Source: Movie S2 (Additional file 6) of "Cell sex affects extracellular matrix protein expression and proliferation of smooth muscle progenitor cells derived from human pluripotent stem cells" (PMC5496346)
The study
The authors differentiate male and female human embryonic and induced pluripotent stem cell lines into smooth muscle progenitor cells (pSMCs), and test whether cell sex and the hormone 17β-estradiol (E2) influence differentiation, extracellular matrix and proliferation.

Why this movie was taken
It is an example of the time-lapse recordings used to count mitosis and cell death. The cells are pSMCs from the male iPSC line HuF1, without E2. For these assays, passage 3 cells were replated on collagen IV at 20,000 cells/cm² and imaging began the next day. Imaging is label-free, wide-field dark-field; there are no fluorescent markers. Images were acquired every 5 min for 48 h; the file has 75 frames, so the interval between movie frames and the span covered are uncertain. Faint seams suggest a 3 × 3 mosaic of fields, but the paper does not describe the layout. No clock or scale bar is visible.

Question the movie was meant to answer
How often, and when, do these cells divide or die during the recording?

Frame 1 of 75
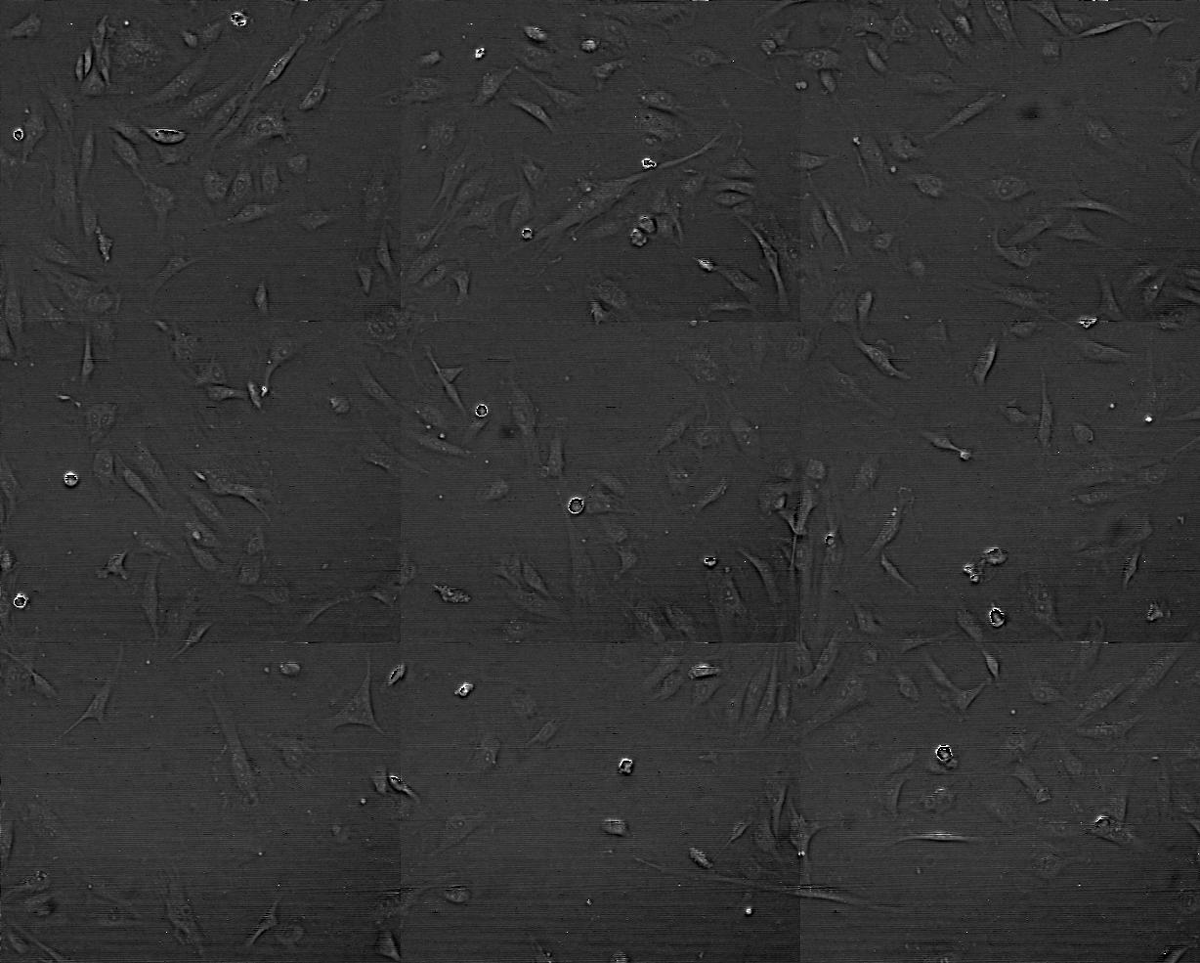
The smooth muscle progenitors have attached to the collagen IV coat and spread as a sparse, subconfluent population, about a day after replating. Most are flat spindles or polygons, some with long processes and a visible nucleus, a shape that implies working adhesions to the matrix, most likely through collagen-binding integrins coupled to contractile actin. Small groups lie side by side, but wide bare areas remain, so crowding probably does not yet limit migration or division.

The experiment follows whether each cell divides, dies or persists; these male HuF1 cells without E2 give a hormone-free reference. Without labels, cell height and shape must report fate. Animal cells entering mitosis usually dismantle most of their adhesions and stiffen their cortex into a sphere, then split and respread as two daughters. Dying cells also retract and round, but typically bleb, fragment and do not respread.

A few dozen cells at most are compact and strongly refractile against the faint, flat majority. In the close-up, two are smooth, bright-rimmed spheres, compatible with mitosis, while others are irregular and granular, more suggestive of dying cells or debris. Poorly attached cells left from replating could look similar, so one frame cannot assign either fate; no division or death has yet been seen.

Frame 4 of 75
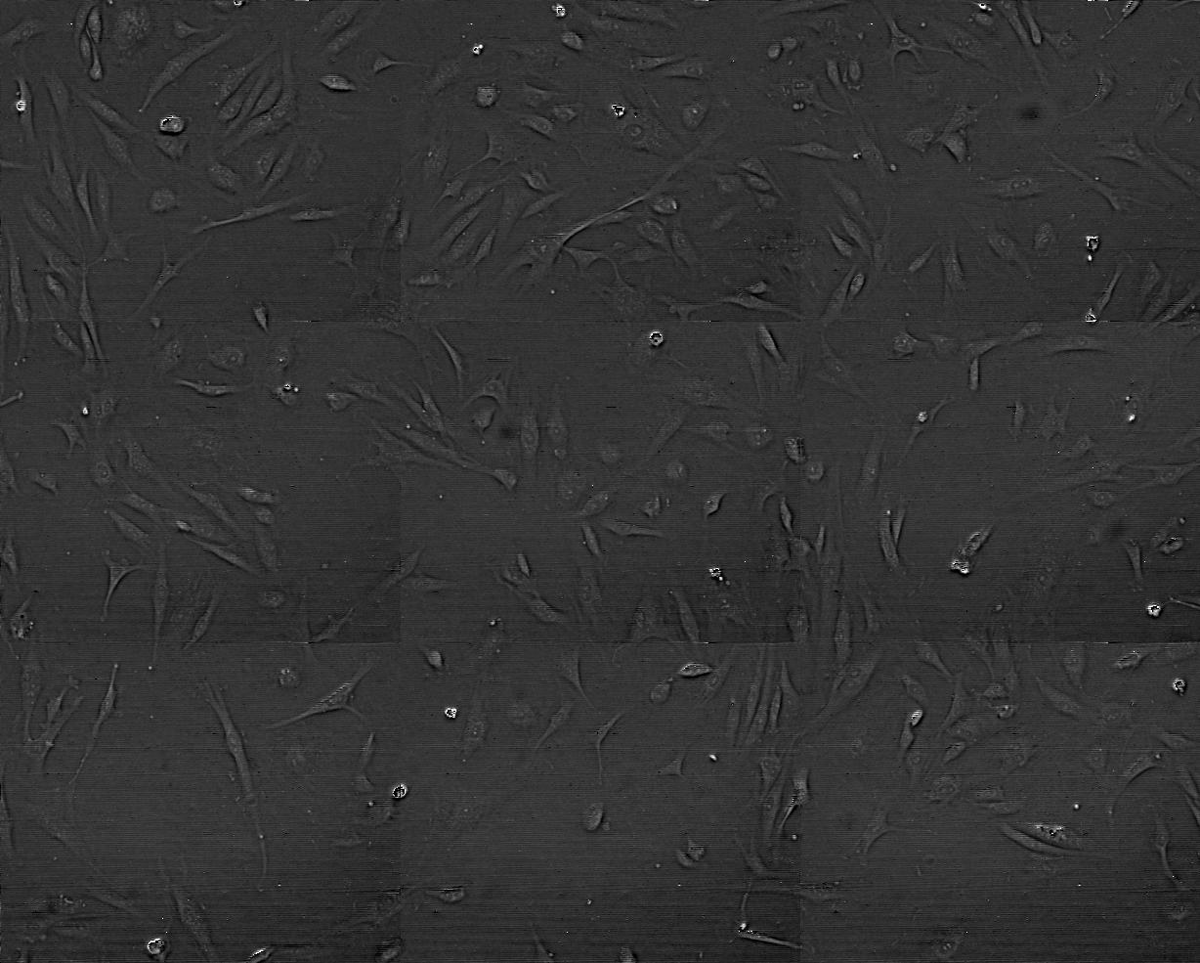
The progenitors are passing through brief rounding episodes while the spread population keeps migrating and remodelling. Both smooth spheres from the first close-up have lost their rounded form by the next frame. One is replaced by neighbouring, more spread cells, as expected if two daughters had re-formed their adhesions, though the split itself was not caught and migrating neighbours could explain the group. This is a probable division, not a proven one.

Other cells stay rounded. In the upper-left field, a thick spindle contracted into a large refractile body and has remained so for three frames without dividing; prolonged mitosis, detachment or early death all fit. The granular cluster in the close-up barely moves while nearby cells reshape, favouring dead material.

Flat cells change shape and neighbours markedly between frames, so the frames are probably tens of minutes apart, coarse enough to miss cytokinesis. Bare substrate remains.

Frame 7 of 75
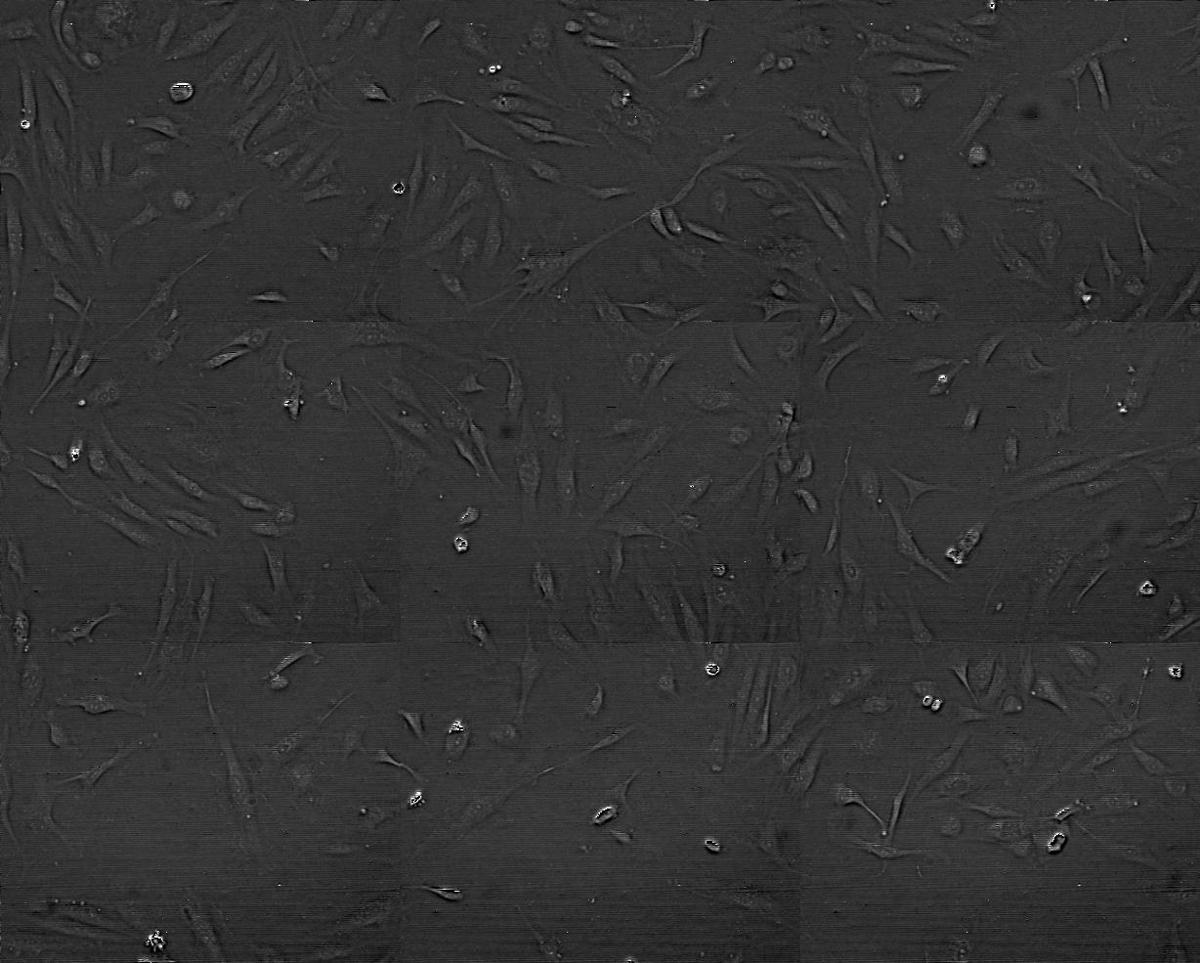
Several progenitors are dividing, and the clearest case is in the lower-right field. Where only flat cells lay one frame earlier, two equal, touching refractile spheres now sit side by side, as expected of daughters just past cytokinesis. Rounding and splitting therefore fit within about one frame interval, which would be roughly 40 minutes if the movie spans all 48 hours. In the upper-middle field, an oval cell gave way to two matched, parallel cells that are still together one frame later, probably sisters re-forming adhesions. Typically, cortical actomyosin drives the rounding, and integrin adhesion then supports respreading.

Other rounded cells do not follow this course. The large body in the upper-left field is still refractile and undivided after further frames, which makes ordinary mitosis less likely. A sphere near the lower-left edge has become lumpy and granular, suggesting the blebbing of early death, though it has not been seen to break up or detach. The granular mass in the right-middle field stays inert while spread cells migrate around it.

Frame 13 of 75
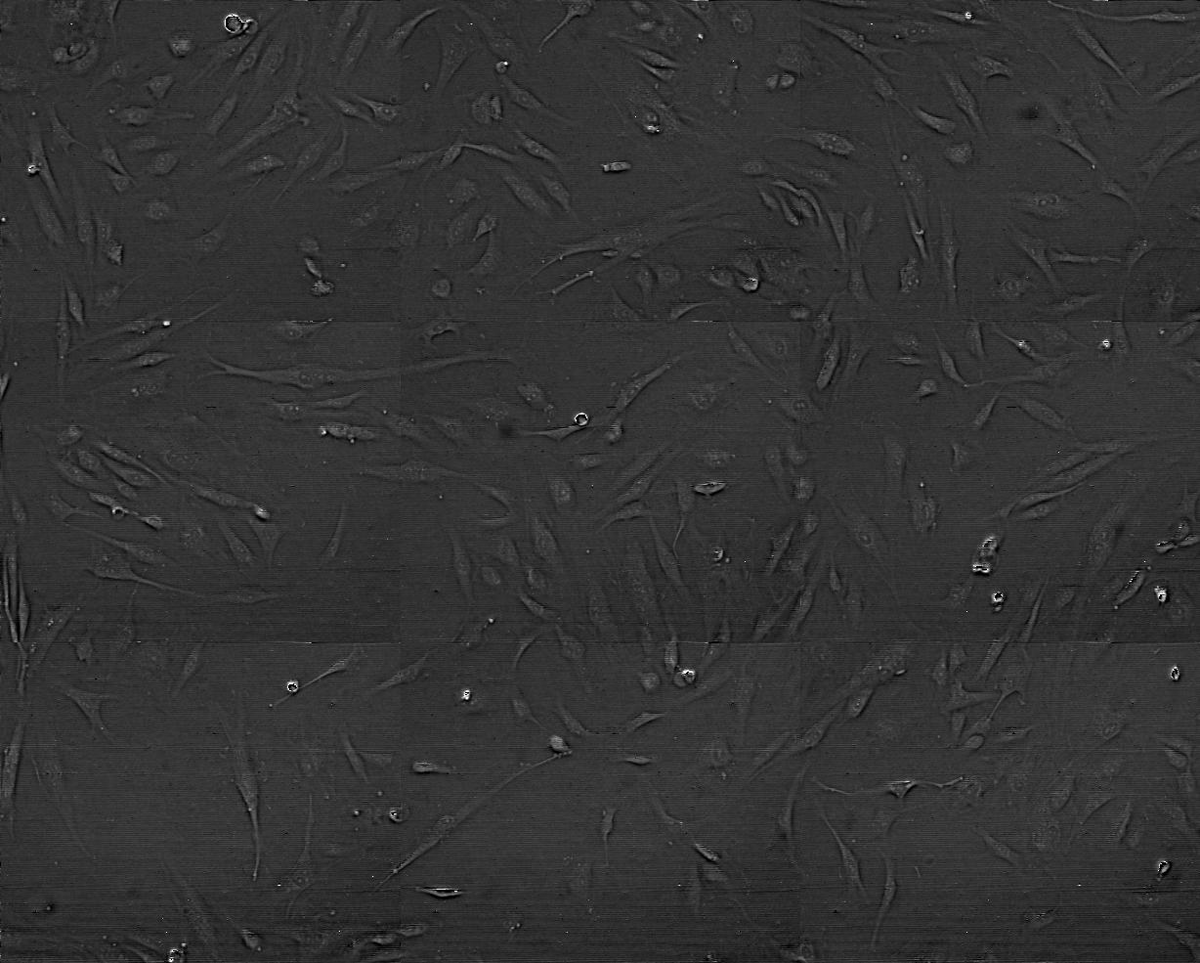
Some progenitors have completed mitosis and returned to the spread state. The touching spheres in the lower-right field gave way within one frame to small, flat cells at the same site, as expected if sister cells quickly rebuilt their matrix adhesions, which strengthens the case for division. A smaller rounded cell in the lower-middle field stayed compact for several frames, then lengthened into a narrow refractile spindle without a visible split. Long rounding alone therefore does not prove death.

The large upper-left body has not resolved. It stays compact and undivided for a twelfth frame, drifting slowly toward the upper edge and becoming less refractile at times. An ordinary mitosis would have finished long before, so death or loss of adhesion is more likely, although no fragments are visible.

Several compact bodies, including two near the right edge, persist throughout with little displacement, while spread neighbours migrate and change shape. They have probably died or lost adhesion. Beside the granular mass, a new lumpy, rounded body has lasted two frames, compatible with early death or mitosis. The lower-left granular body has shifted toward the field edge, so its fate may be lost. Bare substrate remains.

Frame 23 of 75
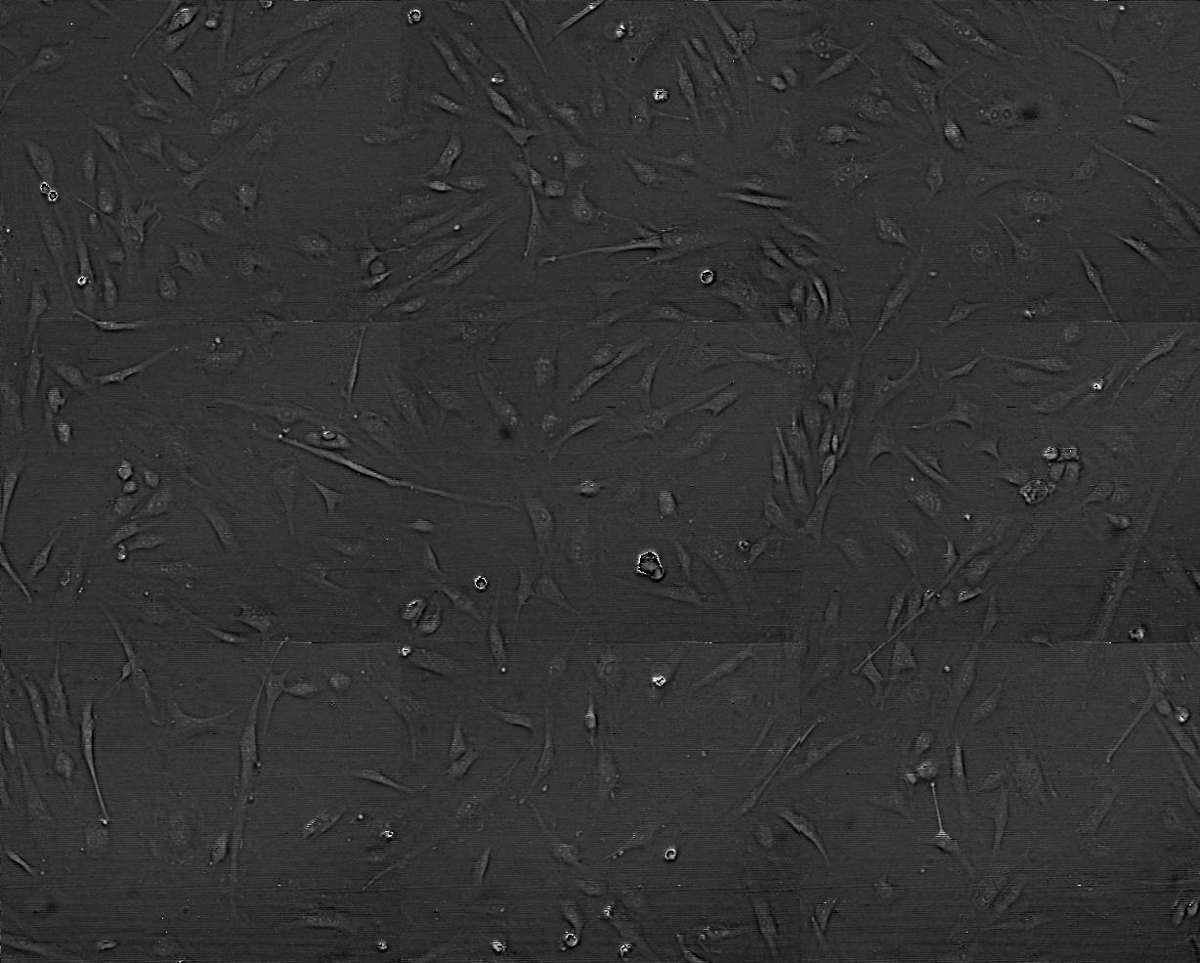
The progenitors keep entering rounded states of different durations. In the middle field, a flat region gains an unusually large, smooth sphere that stays undivided for several frames, then develops a lobed, uneven outline. One possibility is a large, perhaps polyploid, cell delayed in mitosis, a state that typically holds until the spindle checkpoint is satisfied or the cell slips out or dies. The new outline could be blebbing, abnormal cleavage or early respreading, so its fate is still open. Smaller spheres in the upper-middle and right-middle fields appear and disappear within a few frames, compatible with mitosis, though I see no split.

The refractile body in the upper part of the lower-middle field has stayed compact and undivided throughout, roughly six hours if the movie spans 48, so it is probably dead or dying.

I called the granular mass inert, but it has drifted, probably carried by migrating neighbours, so displacement alone does not indicate viability. Bare substrate remains, with no obvious rise in density.

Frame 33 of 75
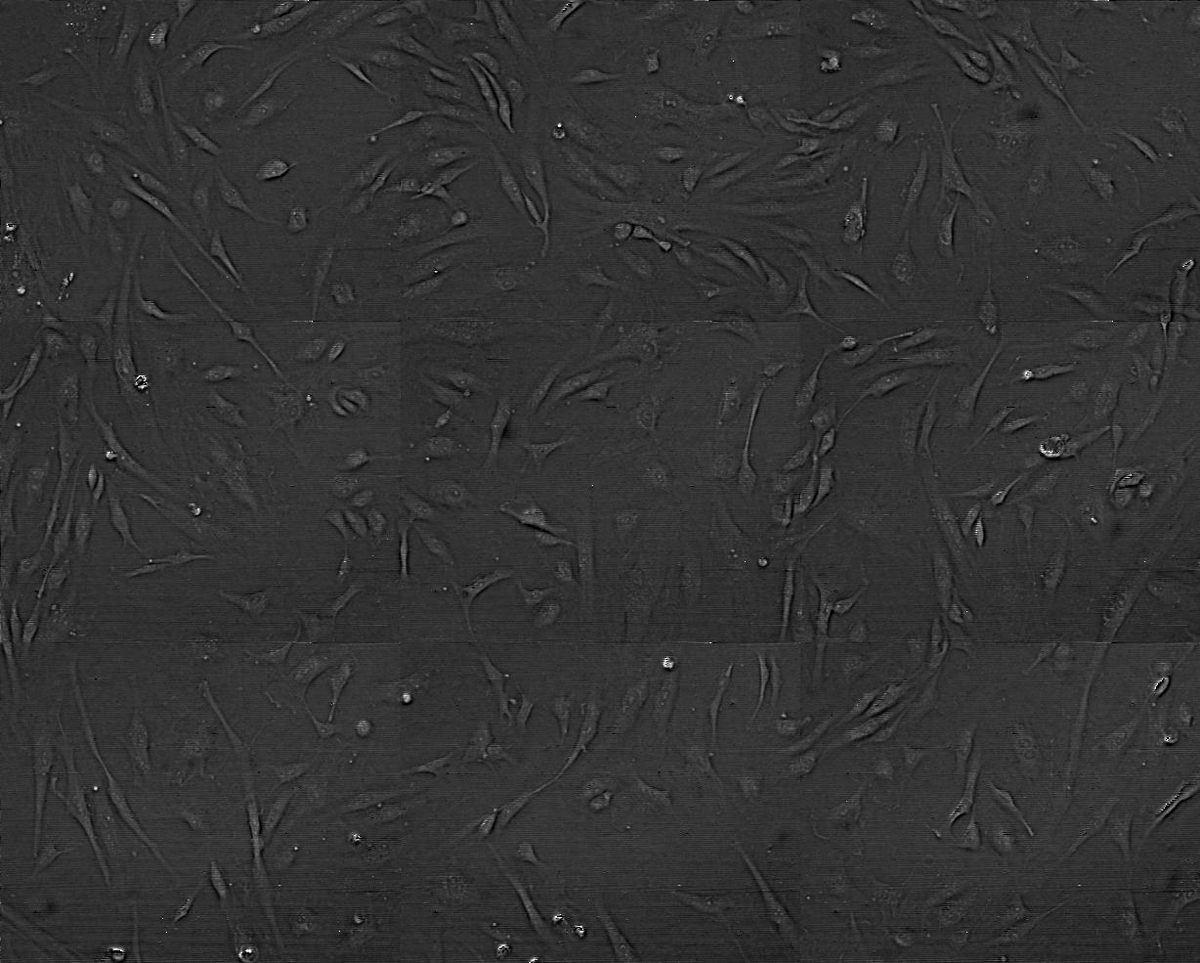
The progenitors continue to divide while also extending, retracting and rearranging. In the lower-middle field, two matched, touching spheres appear where only spread cells lay one frame earlier. By the current frame they have given way to spread, elongated cells, repeating the quick rounding, splitting and readhesion seen earlier, so this is a probable division.

The oversized sphere in the middle field loses its rounded form within one frame, with no obvious fragments or paired daughters. It may have respread after a failed division, or detached, so its fate remains unassigned.

In the left-middle field, the very long spindle lost its process over several frames. Typically, adhesion release and actomyosin contraction drive such retraction, which alone signals neither division nor death.

Dead or dying material accumulates and changes form. The granular mass in the right-middle field has drifted among spread cells and condensed into a large body with a bright rim. The upper-left body reached the upper edge still compact, and the one at the top of the lower-middle field is also unchanged. Several more refractile bodies now sit along the bottom of the lower-middle field. Near the upper-left edge, small refractile particles lie where rounded bodies were seen recently, possibly fragments of a dying cell. Bare substrate remains.

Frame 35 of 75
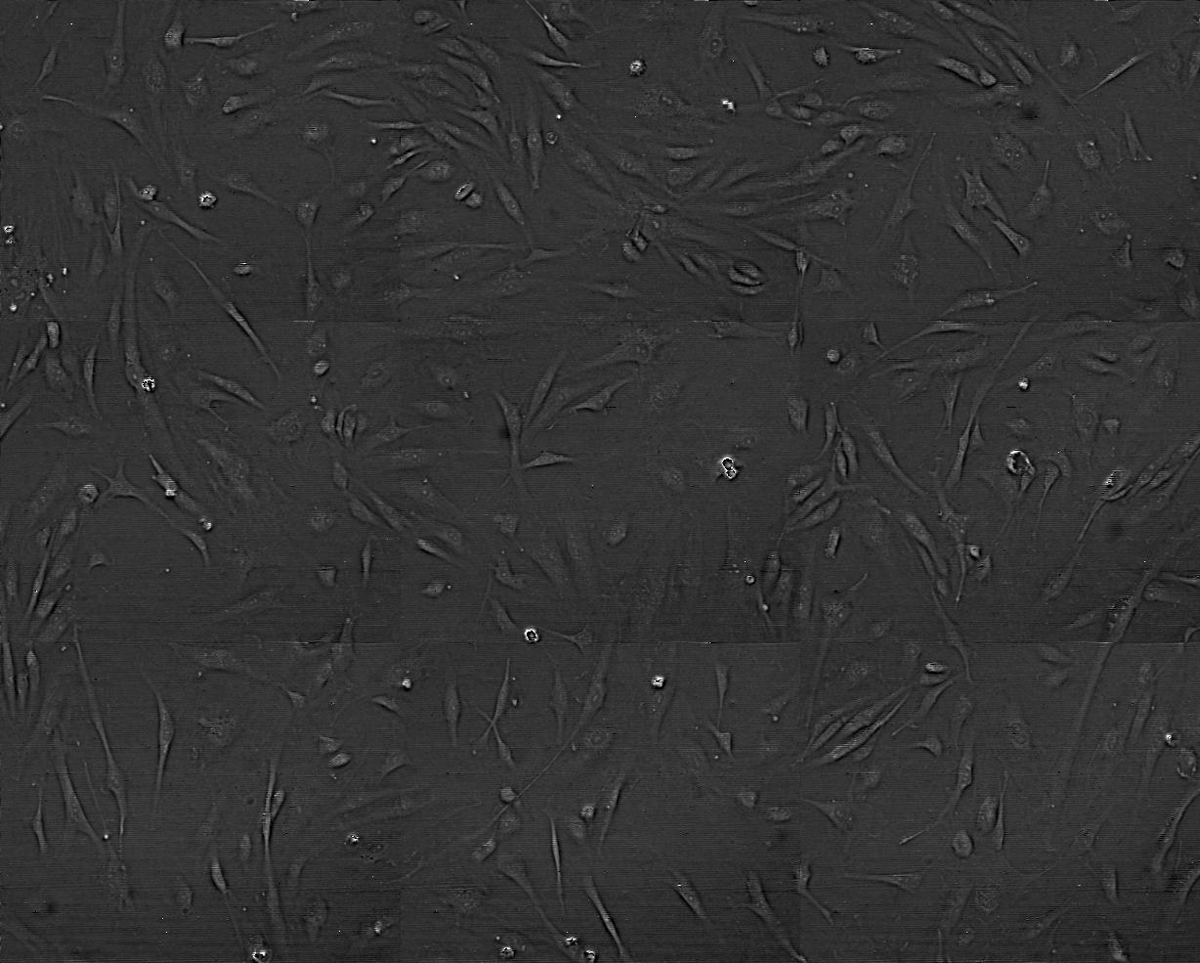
A new group of progenitors has lost its spread shape within one or two frame intervals. In the middle field, a spindle shortens over two frames, and a bright, two-lobed refractile body stands close by in the current frame. This is probably that cell caught near cytokinesis, although the unequal lobes also allow blebbing or death; respreading as two cells would settle it. Single rounded bodies have also appeared at the bottom of the middle field and in the upper-middle field, too recently to assign a fate.

In the upper-left field, a lumpy body rounded one frame ago is now smaller and duller, without visible daughters, while another stands nearby, so either could be dying.

In the left-middle field, small refractile particles shift along with an elongated cell, probably debris stuck to it. Particles near the upper-left edge remain scattered with no respread cell, favouring death there. The long-lived body atop the lower-middle field is still compact.

